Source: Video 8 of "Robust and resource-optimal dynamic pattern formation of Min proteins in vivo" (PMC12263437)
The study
The authors engineer E. coli (MG1655 background) so that the levels of MinD and MinE, proteins of the Min cell-division system, can be raised or lowered, and film how MinD is distributed in the cells at different levels of the two proteins.

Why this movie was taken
It is an example of a cell from the high end of the MinD range. MinD carries an N-terminal msfGFP tag (green), so green brightness shows where MinD is. The strains also carry an mCherry reporter downstream of minE, which is not shown here. Single panel; cells grow on an agarose pad of growth medium. The exact strain, inducer dose and growth medium of this cell are not given. The authors' printed label reads "Fluorescent Patches". GFP was imaged every 2 s; the printed clock, read as min:s, runs from 00:02 to 01:00 over 30 frames. Scale bar 5 µm.

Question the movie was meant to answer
How is MinD distributed along a cell with a high MinD level, and does that distribution change over about a minute?

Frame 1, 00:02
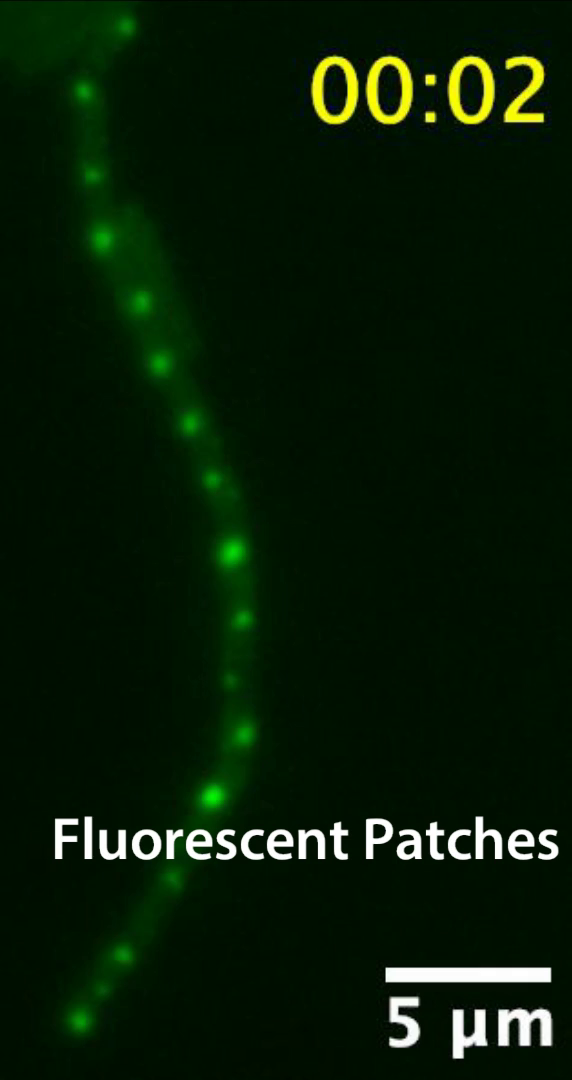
MinD in this cell is concentrated into a row of compact foci, with a fainter haze of msfGFP-MinD between them. MinD is an ATPase: bound to ATP, it dimerises and attaches to the inner membrane through its C-terminal amphipathic helix, recruiting more MinD as well as the division inhibitor MinC. MinE binds membrane MinD, triggers ATP hydrolysis and releases it; MinD then swaps nucleotide in the cytoplasm and rebinds elsewhere. In normal-length cells this cycle carries MinD from one pole to the other and back within about a minute, leaving midcell least inhibited so that FtsZ assembles there.

Here the cell is a filament of at least 30 µm with no obvious septum, as expected if excess MinD, with MinC, blocks division along its length, though MinC and FtsZ are not imaged. About seventeen foci of unequal brightness lie mostly 2 µm or so apart, one at the only pole clearly in view. Each is about 0.55 µm across, close to the resolution of light microscopy, unlike the broad polar or banded zones of oscillating cells. They could be membrane patches balanced by local MinE-driven turnover, one phase of a moving or standing wave, or aggregates of overproduced fusion protein. A single frame cannot separate these; the test is whether foci dim, swap or travel over the coming minute.

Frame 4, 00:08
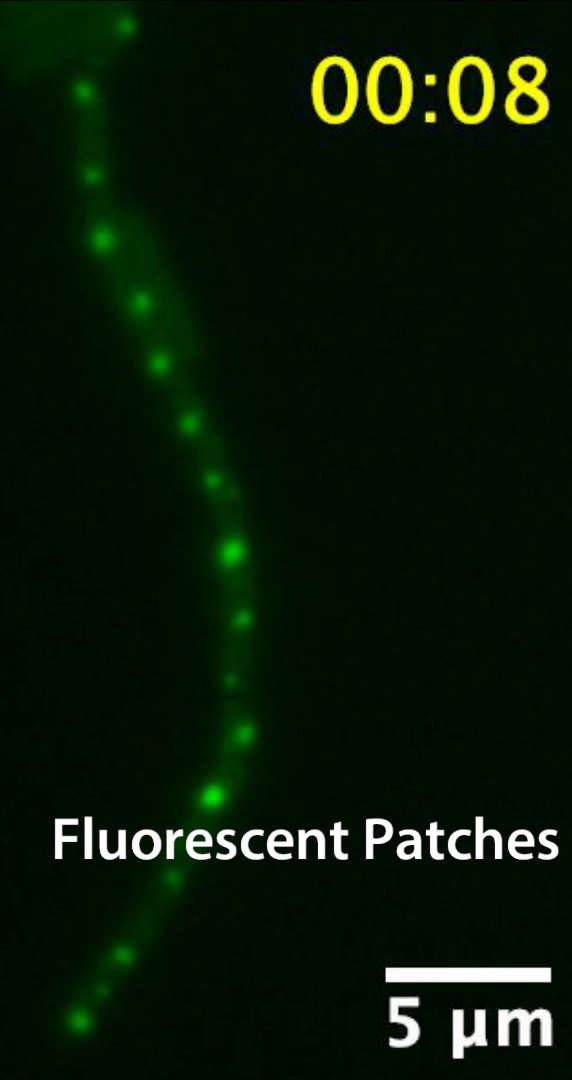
MinD holds its pattern over these six seconds: every focus along the filament stays in place, the bright ones remain bright and the weak ones weak, and no neighbouring pair trades intensity. The foci lose about 5% of their brightness together, and the haze between them fades too. MinD leaving the membrane should instead have brightened the haze, so photobleaching is the likelier cause.

This already argues against a fast wave. In a filament with a standing wave filmed in the same study, MinD zones grow and shrink so quickly that after six seconds the pattern no longer resembles its starting state. A slower wave or a long pause between switches remains possible.

Stable foci need not contain immobile protein. Cytoplasmic MinD-GFP diffuses at about 16 µm²/s in other work (PMC4446092), so it should cross the roughly 2 µm between foci in under a second. Patches could exchange molecules constantly while binding and MinE-driven release balance at each site. Aggregates would look equally still; photobleaching recovery could distinguish them.

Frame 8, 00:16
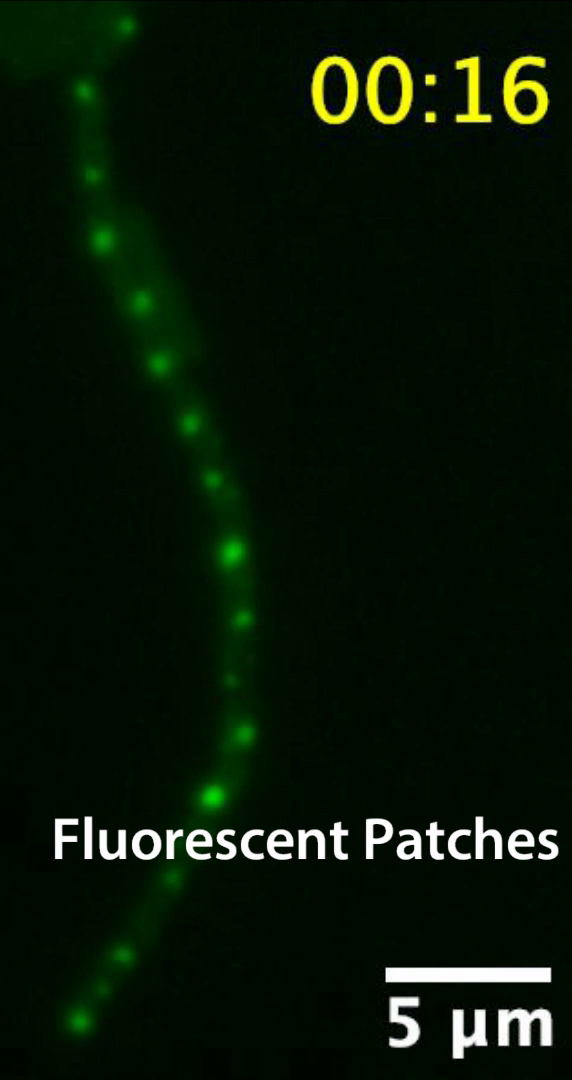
MinD still has not redistributed: each focus keeps its place and, nearly always, its rank in brightness, and the gaps between foci stay dim. Fourteen seconds is longer than the half-cycle of about 11 s in a standing-wave filament from the same study, and close to the 16 s half-cycle of its normal-length oscillating cells. A standing wave at the filament tempo should by now have drained some foci and filled the gaps. A stationary pattern is therefore more likely, but models and experiments elsewhere give longer periods when MinD is raised (PMC1484588), so a slower cycle is not excluded.

The weak foci also survive beside much brighter neighbours. If patches simply competed for a shared MinD pool, with bound MinD recruiting more, strong ones would be expected to drain weak ones eventually. Their coexistence could mean that MinE-driven release and nucleotide exchange limit each patch's growth and resupply its neighbours. Competition could also be too slow to see yet, and inert aggregates would need no such balance.

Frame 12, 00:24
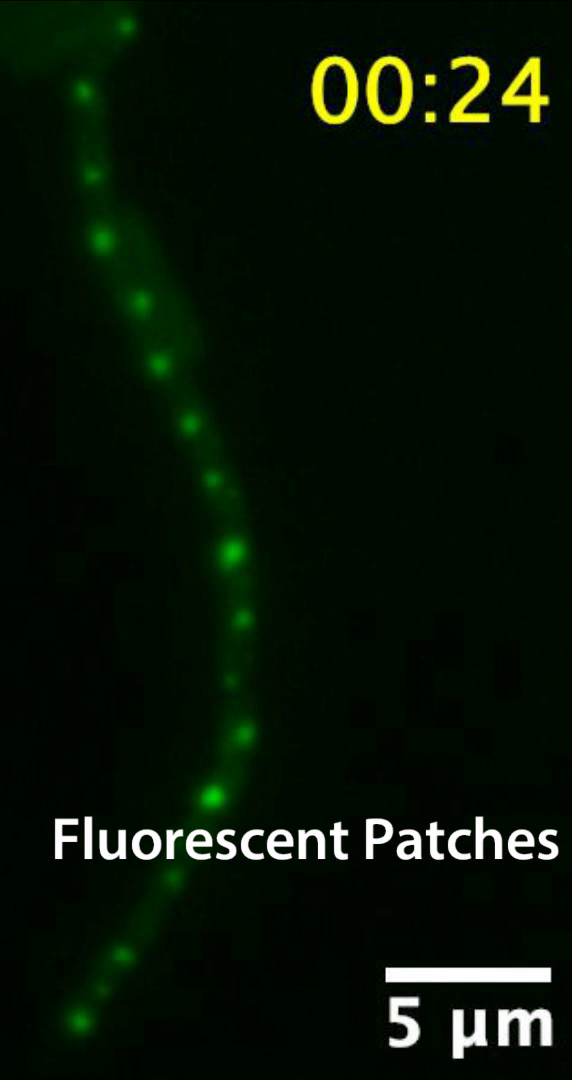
MinD again shows no redistribution: over these eight seconds no focus along the filament moves, merges, splits or trades brightness with a neighbour, including the faint ones nearer the pole in view. The record now spans 22 s, about one full cycle of the standing-wave filament filmed in the same study and more than half a cycle of its normal-length cells, yet no focus has begun to empty. A wave at either tempo should have shown itself; a markedly slower one still could come.

The unchanged foci also say something about upkeep. Min models give membrane-bound MinD a diffusion constant of roughly 0.01 to 0.06 µm²/s (PMC1484588, PMC3854456). A free molecule would then wander about 0.7 to 1.6 µm in 22 s, further than the 0.55 µm width of a focus, yet the foci have not widened. A loose membrane cluster should have blurred. Something must hold these foci compact: perhaps continual MinE-driven release and recapture of MinD at each site, or else tight self-association in an aggregate. Stillness alone cannot decide between the two.

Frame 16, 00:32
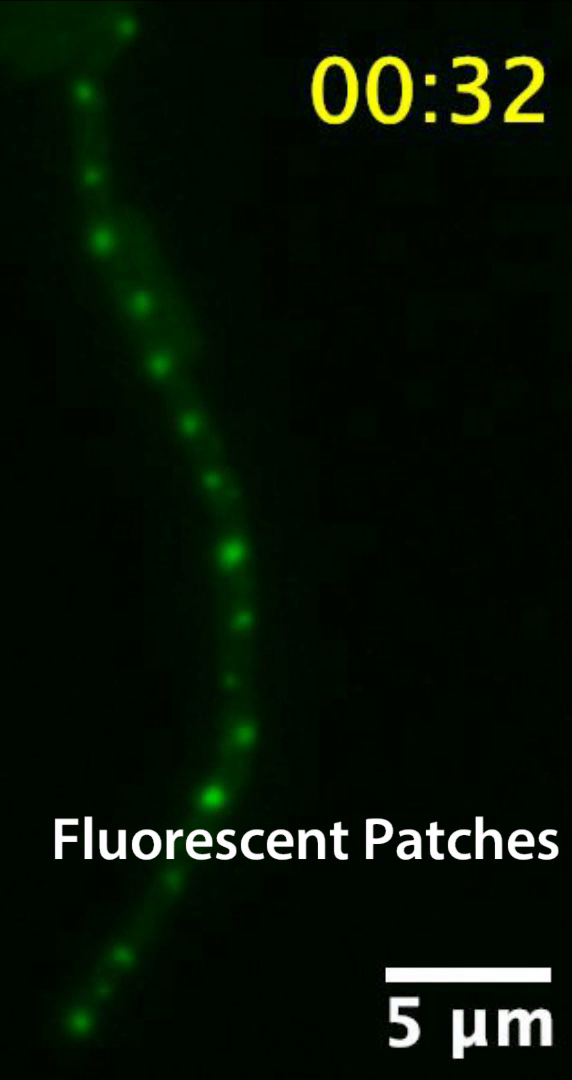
MinD keeps the same pattern for another eight seconds: no focus along the filament empties, shifts or gains on a neighbour, and the gaps do not fill. The record now covers 30 s, nearly a whole cycle of the normal-length oscillating cells in the same study and well beyond one cycle of its standing-wave filament. That makes a static pattern the best reading, although a much slower cycle remains possible.

The foci also hold their positions across the cell's width. They are about half as wide as the roughly 1 µm filament, and several in its curved stretch sit 0.15 to 0.25 µm to one side or the other of its midline. This suggests MinD occupies local patches, not complete rings around the cell, though a single focal plane cannot show the full circumference. Aggregates could also sit off-axis: in other E. coli work, they collect at poles and around midcell because nucleoids exclude them (PMC3636022). In a filament, gaps between nucleoids could give a similar spacing. DNA is not imaged here, so this remains untested.

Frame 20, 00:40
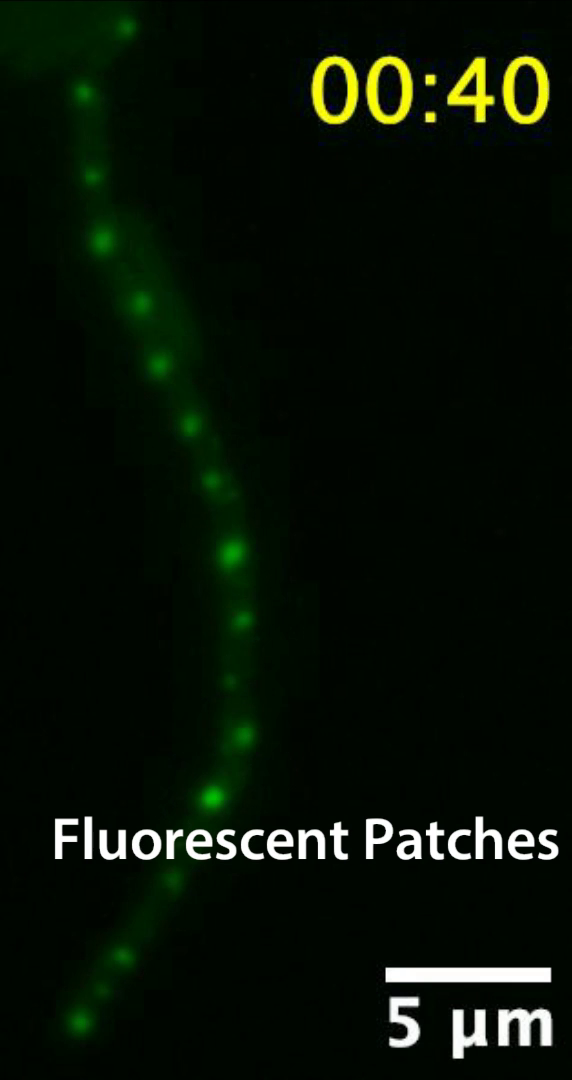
MinD stays in its fixed patches: over these eight seconds no focus along the filament moves, splits or fades relative to its neighbours, and none appears in a gap. The record now covers 38 s, longer than a full cycle of the oscillating cells in the same study. The pattern has not simply returned to its starting phase, because 2 s sampling would have caught foci emptying and refilling in between.

The spacing adds a clue. Gaps average 2.05 µm and vary by only about a fifth, more evenly than random seeding would give. They are also far shorter than the 8 to 9 µm wavelength of the study's standing-wave filament, so the foci are not just that wave frozen in place. A reaction-diffusion balance could set the distance, but so could aggregates held between regularly spaced nucleoids. Near the pole in view, a weak focus sits only about 1.2 µm from a brighter one on each side, as if close neighbours limited its share of MinD. Yet another weak focus has the widest gaps, about 2.75 µm each, so crowding alone does not explain which foci are weak.

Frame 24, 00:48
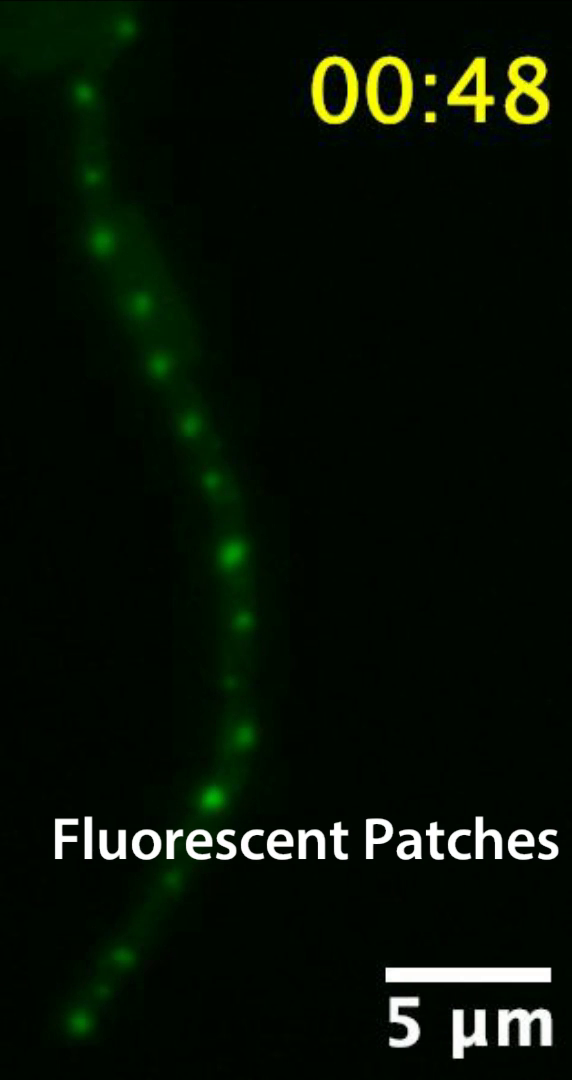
MinD still holds its fixed patches: over these eight seconds each focus along the filament keeps its place and relative brightness, including the faint one between its brighter neighbours near the pole in view. The record now covers 46 s, about two cycles of the standing-wave filament in the same study, and no focus has emptied, which further supports a static pattern.

The foci also show that the filament has barely lengthened. If it doubled every 30 to 60 minutes, as E. coli commonly does on growth medium, 46 s would add about 1 to 2%, or 0.3 to 0.5 µm over the 30 µm between the outer foci. That distance instead stays constant to within about 0.02 µm, so this cell is hardly elongating, if at all. Overproduced MinD, a long division block or illumination stress could each slow growth; that is a guess. Patch behaviour during growth therefore remains untested: a self-organised MinD pattern would probably split patches or insert new ones as gaps widened, whereas inert aggregates would simply be carried apart.

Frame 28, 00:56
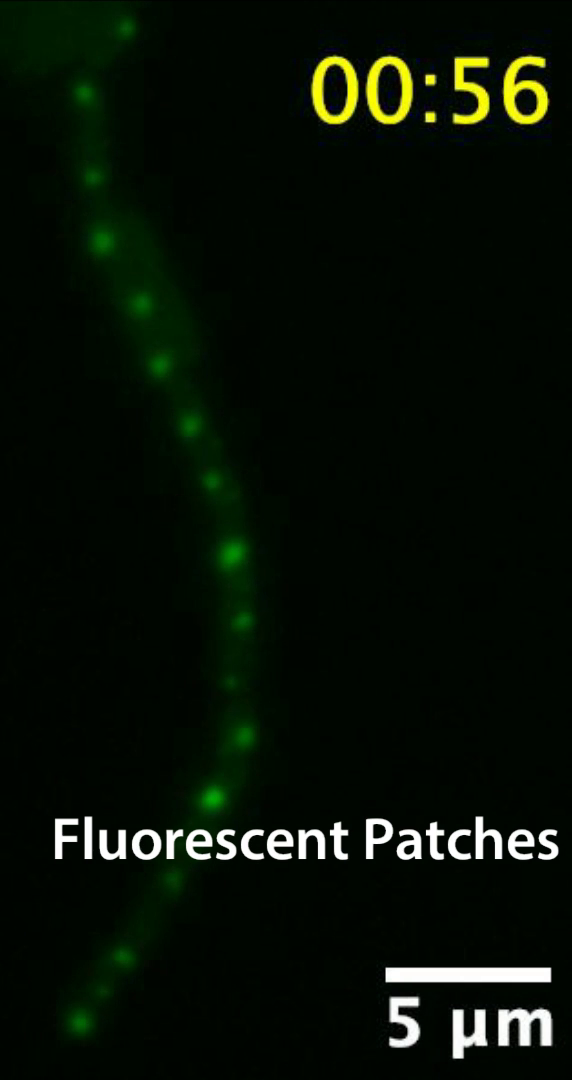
MinD remains in the same fixed patches: over these eight seconds no focus along the filament moves, fades relative to its neighbours or appears in a gap. The record now spans 54 s, well over one and a half cycles of the normal-length oscillating cells in the same study, without one handover, so ordinary oscillation is very unlikely in this cell.

A static pattern changes what division control would sense. An oscillating cell gives FtsZ a low-inhibitor zone only as a time average, whereas here the gaps stay low in MinD continuously. If MinC follows MinD, those gaps should be the most permissive sites, yet the filament shows no clear constriction. The faint MinD between patches may still recruit enough MinC to block Z-rings, or nucleoid occlusion (SlmA) may protect gaps that lie over DNA. Both are guesses, since MinC, FtsZ and DNA are not imaged, and fluorescent MinD could miss shallow constrictions.

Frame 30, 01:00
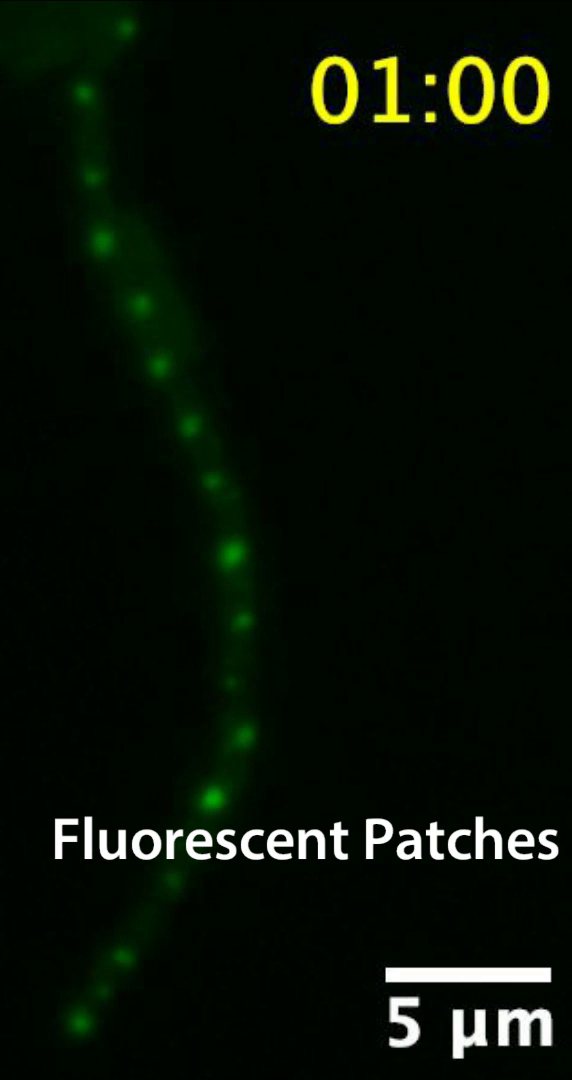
MinD ends the movie in the same fixed patches: no focus along the filament moves, empties or gains clearly on its neighbours in these last four seconds. Over the full 58 s the answer is a stationary, multi-focal MinD distribution, with no pole-to-pole or standing-wave exchange at the tempo of the study's oscillating cells. A cycle lasting many minutes cannot be excluded.

What holds the patches is open. In cells lacking MinE, MinD usually covers the whole membrane, which would suggest that some MinE activity clears the gaps here. But MinCD without MinE can also look patchy, possibly as MinC-MinD copolymers (PMC6803595), so the dim gaps do not prove that MinE is working. Reconstituted MinD and MinE can form nearly stationary spots whose molecules keep exchanging (PMC6803595), so a static pattern need not be an inert one. The authors' supplement calls the structures in this movie aggregates that barely move, found at MinD levels above those with dynamic patterns. Photobleaching recovery and the MinE signal could tell inert aggregates from exchanging patches.

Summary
MinD-ATP binds the inner membrane and recruits more MinD and the division inhibitor MinC; MinE stimulates ATP hydrolysis, releasing MinD to exchange nucleotide and rebind. In the study's normal-length oscillating cells, this cycle takes about 32 s, and in a filament with a standing wave about 22 s. Here MinD did not cycle between sites. At 00:02, msfGFP-MinD occupied about seventeen unequal foci, each about 0.55 µm across, along a filament of at least 30 µm, mostly 1.7 to 2.8 µm apart, with a fainter haze between them. By 00:16 and 00:32 no focus had emptied, moved or merged, and at 00:48 and 01:00 the bright and weak foci kept their places and approximate rank. Foci lost about a third of their brightness over the minute and the haze faded similarly, as expected from photobleaching and not from MinD moving off the membrane. Local binding balanced by MinE-driven release could hold such patches, but inert aggregates would look the same. The filament shows no obvious septum, consistent with blocked division, although MinC and FtsZ were not imaged.

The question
MinD in this high-MinD cell is distributed as many discrete patches along the filament, including one at the pole in view, and this pattern does not visibly change between 00:02 and 01:00. The movie answers both parts clearly for this cell and this minute. The 00:02 frame shows the distribution; 00:16, 00:32, 00:48 and 01:00 show that the same foci persist, and the 2 s sampling reveals no emptying and refilling in between. The record is nearly two cycles of a normal oscillating cell in this study, so oscillation at that tempo is very unlikely, though a cycle of many minutes remains possible. The authors' supplement places such barely moving aggregates above the MinD range of dynamic patterns. This one cell cannot by itself show that MinD level causes the patches, nor whether their molecules turn over.

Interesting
First, the filament did not measurably lengthen. The 30 µm between its outer foci stayed constant to about 0.02 µm, whereas doubling every 30 to 60 minutes would have added 0.3 to 0.7 µm. Confidence in the measurement is high; the cause is a guess, such as MinD overproduction, a long division block or illumination stress. Longer filming of cell outlines at several MinD levels and light doses would test this.

Second, the foci are spaced more evenly than random seeding would give, and several times closer than the 8 to 9 µm wavelength of the study's standing-wave filament. A different self-organised pattern or nucleoid gaps could set this distance. Confidence is moderate for the regularity and low for its cause. The offset of several foci to either side of the filament's midline fits both ideas. Three-dimensional imaging with membrane and DNA dyes, plus photobleaching recovery, could separate them.

Third, two neighbouring regions, one beside the filament and one near the end opposite the pole in view, have diffuse signal without comparable patches. They may be other cells with different MinD:MinE ratios. Confidence is low, because defocus or autofluorescence could contribute. Focal stacks, a strain without GFP, and the mCherry reporter measured cell by cell would test this.

